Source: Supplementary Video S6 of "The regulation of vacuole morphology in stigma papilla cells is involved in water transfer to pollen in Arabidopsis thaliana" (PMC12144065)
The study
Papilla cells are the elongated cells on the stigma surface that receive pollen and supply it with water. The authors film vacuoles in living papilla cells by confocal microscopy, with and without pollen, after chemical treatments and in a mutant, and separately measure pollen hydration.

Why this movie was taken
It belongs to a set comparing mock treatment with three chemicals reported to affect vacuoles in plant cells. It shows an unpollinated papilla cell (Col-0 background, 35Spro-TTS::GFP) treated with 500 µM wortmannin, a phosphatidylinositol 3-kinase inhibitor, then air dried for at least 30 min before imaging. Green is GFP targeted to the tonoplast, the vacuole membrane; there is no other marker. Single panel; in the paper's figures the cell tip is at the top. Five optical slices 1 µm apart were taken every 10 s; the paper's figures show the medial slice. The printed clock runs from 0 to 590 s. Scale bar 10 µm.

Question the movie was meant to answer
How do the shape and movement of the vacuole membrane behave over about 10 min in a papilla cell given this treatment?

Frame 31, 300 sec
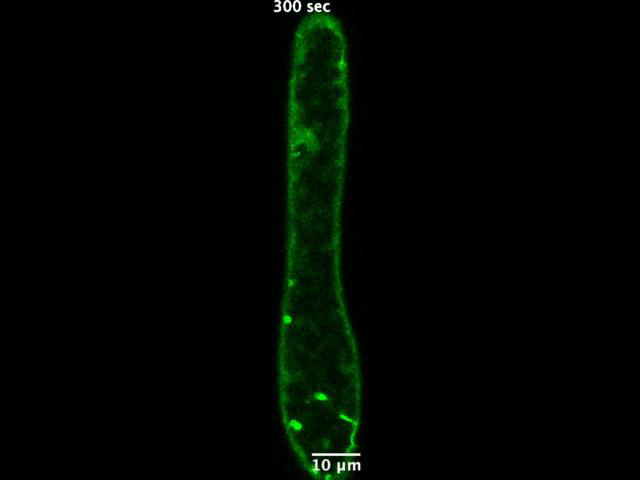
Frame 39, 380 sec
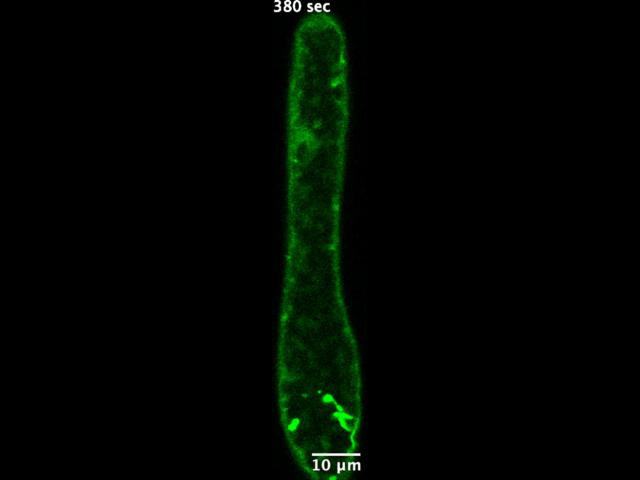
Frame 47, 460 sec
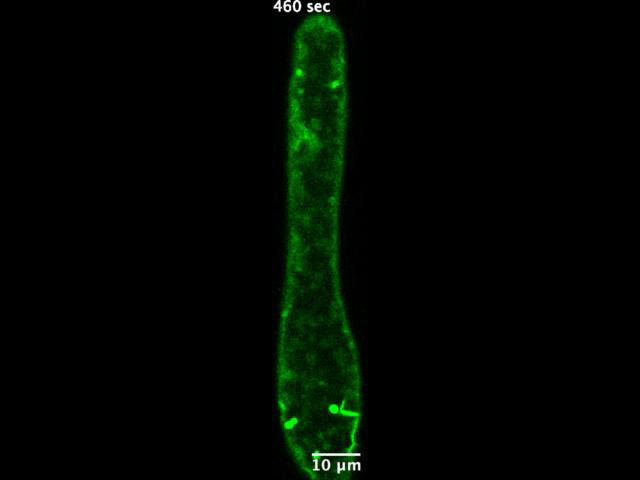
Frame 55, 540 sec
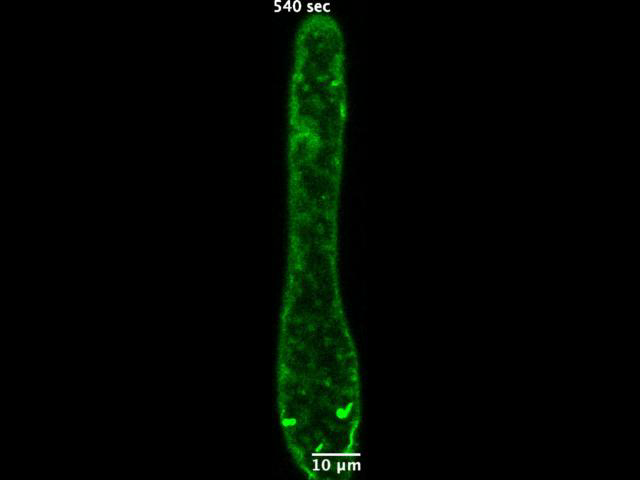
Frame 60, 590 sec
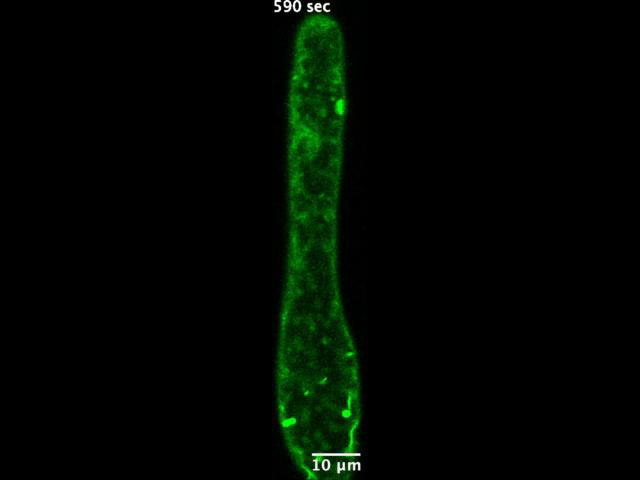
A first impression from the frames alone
Straight, plate-like membranes turn around the bulb and appear as rods, V shapes, parallel bars and an oval face. Frames: a fork at 380 s, a wide V at 460 s, two nearly parallel bars of similar length flanking the bulb at 470 s, a dim oval of about 4 by 2.5 µm at 520 s, and a single rod against the bulb at 530-550 and 590 s. The rods are straight, with sharp ends. Inference: these are stiff, flat membrane plates or one flattened cup seen from different angles. Parallel bars would be a cut through both walls of the cup, and the oval one face. An ordinary fluid tonoplast strand should bend more. Stacked membranes held together by weakly dimerizing GFP could provide the stiffness, so the plates may be partly a marker effect.

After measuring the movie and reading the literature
Small folds of membrane beside a vacuole bulb
In one drug-treated stigma cell, short bright pieces of vacuole membrane beside a round bulb change between bars, Vs and once a dim oval; these fit ordinary membrane folds cut at different angles, but one oval does not prove plates and nothing shows they are unusually stiff.

Three tests set the limits. No z-stack is published, so sheets cannot be told from tubules in 3D. The stiffness test came out against the reader. The rod-to-oval link is 1 event in 1 cell, and ovals shifted in time pair with rods about as often (mean 0.48, maximum 4).

Papilla cells normally divide and refuse their vacuole continually. In this 500 µM wortmannin cell one large vacuole remains, with a bright bulb near its base. The shapes described are real: a fork at 380 s, paired bars at 400-440 s, a V at 460 s, two parallel bars at 470 s, a lone 4.3 µm rod at 510 s, a dim oval at 520 s, then a rod on the bulb. Bars are 0.8-1.0 µm wide, near the blur limit; the oval is 3.3-4.1 by 2.2-2.9 µm by threshold. One correction: the parallel bars lie between bulb and right wall and do not flank the bulb on both sides.

A fold seen edge-on and then face-on would give a bright rod and a dim oval, and dim patches also sit by bars at 370, 390 and 480 s. In the 10 µM movie, oblique partitions pair a sharp line with a hazy face. This makes folds the slight favourite at about 55%; tubules plus a separate body remain open at about 35%.

Stiffness is not supported. The strand on the same bulb bends and kinks at 120-220 s. Over 4 µm, tonoplast is at least as straight in mock, 1 and 10 µM (median deviation 0.27, 0.19, 0.20 µm) as here (0.31 µm, inflated by merged Vs). Isolated rods occur in all 5 other movies opened, mock included, and parallel bars in at least 4, so rods are not shown to be a wortmannin effect. The whole bulb-rod-oval sequence appears in none of the 5. GFP gluing is untested.

The authors arrow these structures in Figs. 2e and 4f as tonoplast invaginations without describing the changing shapes. The nearest paper opened, Han 2015, already links multilayered bulbs to strands, treats strands as possible cut sheets and discusses GFP dimerization; flat double-membrane sheets with bulbs are also in print. What is left is the 10-s shape changes beside one bulb in one cell.

Conclusion: real observation, probably ordinary small tonoplast folds; plate geometry plausible but unproven, special stiffness unsupported.

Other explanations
1. Narrow tubules or several strands or tubular vacuoles crossing the slice, with the oval a separate body: about 35%. For: paired lines and tubular vacuoles are common in this tissue (text and Fig. 1b); bar width near blur limit; pairing at chance. Against: dim patches then need separate bodies. It would also meet the reader's own refutation.
2. One flattened cup cut through both walls: about 10%, a special case of the fold account. For: arms of similar length with a vertex on the bulb side. Against: arms open and close widely between frames and end at the wall; two flaps fit equally.
3. Stacks held by weakly dimerizing GFP: about 25% as a contributor to any account. For: bulb and rods at least 2.5 times the outer tonoplast (clipped), 35S-driven TTS::GFP; bright bulbs have been blamed partly on GFP. Against: no control; two membranes alone brighten the signal; GFP variant not given in the passages read.
4. Wortmannin-specific structure: not shown for rods, which the detector finds in mock (58) and at all doses without a dose trend. The authors' dose claim concerns invaginations in general.
5. Drift, bleaching, splicing: about 3%. Wall and left dumbbell stay sharp while bars change; small focus shifts may hide bars in single frames.

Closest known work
Nearest: PMC4411111 (Han 2015, passages opened): bulbs are multilayered, joined to tonoplast or transvacuolar strands; strands may be cross-sections of sheets; GFP dimerization debated. Same: bright bulb plus strand or sheet. Differs: seedling epidermis, no wortmannin in passages found, no rod-to-oval sequence. What is left as new: only the 10-s shape changes beside one bulb in a wortmannin-treated papilla cell.
PMC3438137 (DMP1, passages opened): double-membrane vacuolar sheets, straight in EM, with bulbs, in a GFP-fusion system. Differs: protein-induced, tobacco, sheets cross the lumen.
PMC1190192 (Reisen 2005, passages opened): 3D vacuoles with strands, large sheets, bulbs, tobacco cells.
PMC5181587 (passages opened): wortmannin fuses zig-1 vacuoles and increases strands; no plates in passages found.
The monomeric-GFP bulb study (reference 24 in Han 2015) was not found by search; known only through a check.

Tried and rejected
Automatic segmentation of frames 39-60 merged arms and wall, and its bulb finder jumped to bars at frames 39, 43, 44; only isolated rods were used. Straightness against mock and doses: no excess. Rod-oval pairing with time-shift control: recovers the visible case but does not exceed chance; its detectors are crude, and a first version returned nothing. Rod-to-oval brightness conservation not attempted because rods are clipped. Searches for monomeric-GFP bulbs and wortmannin invaginations gave no closer paper.

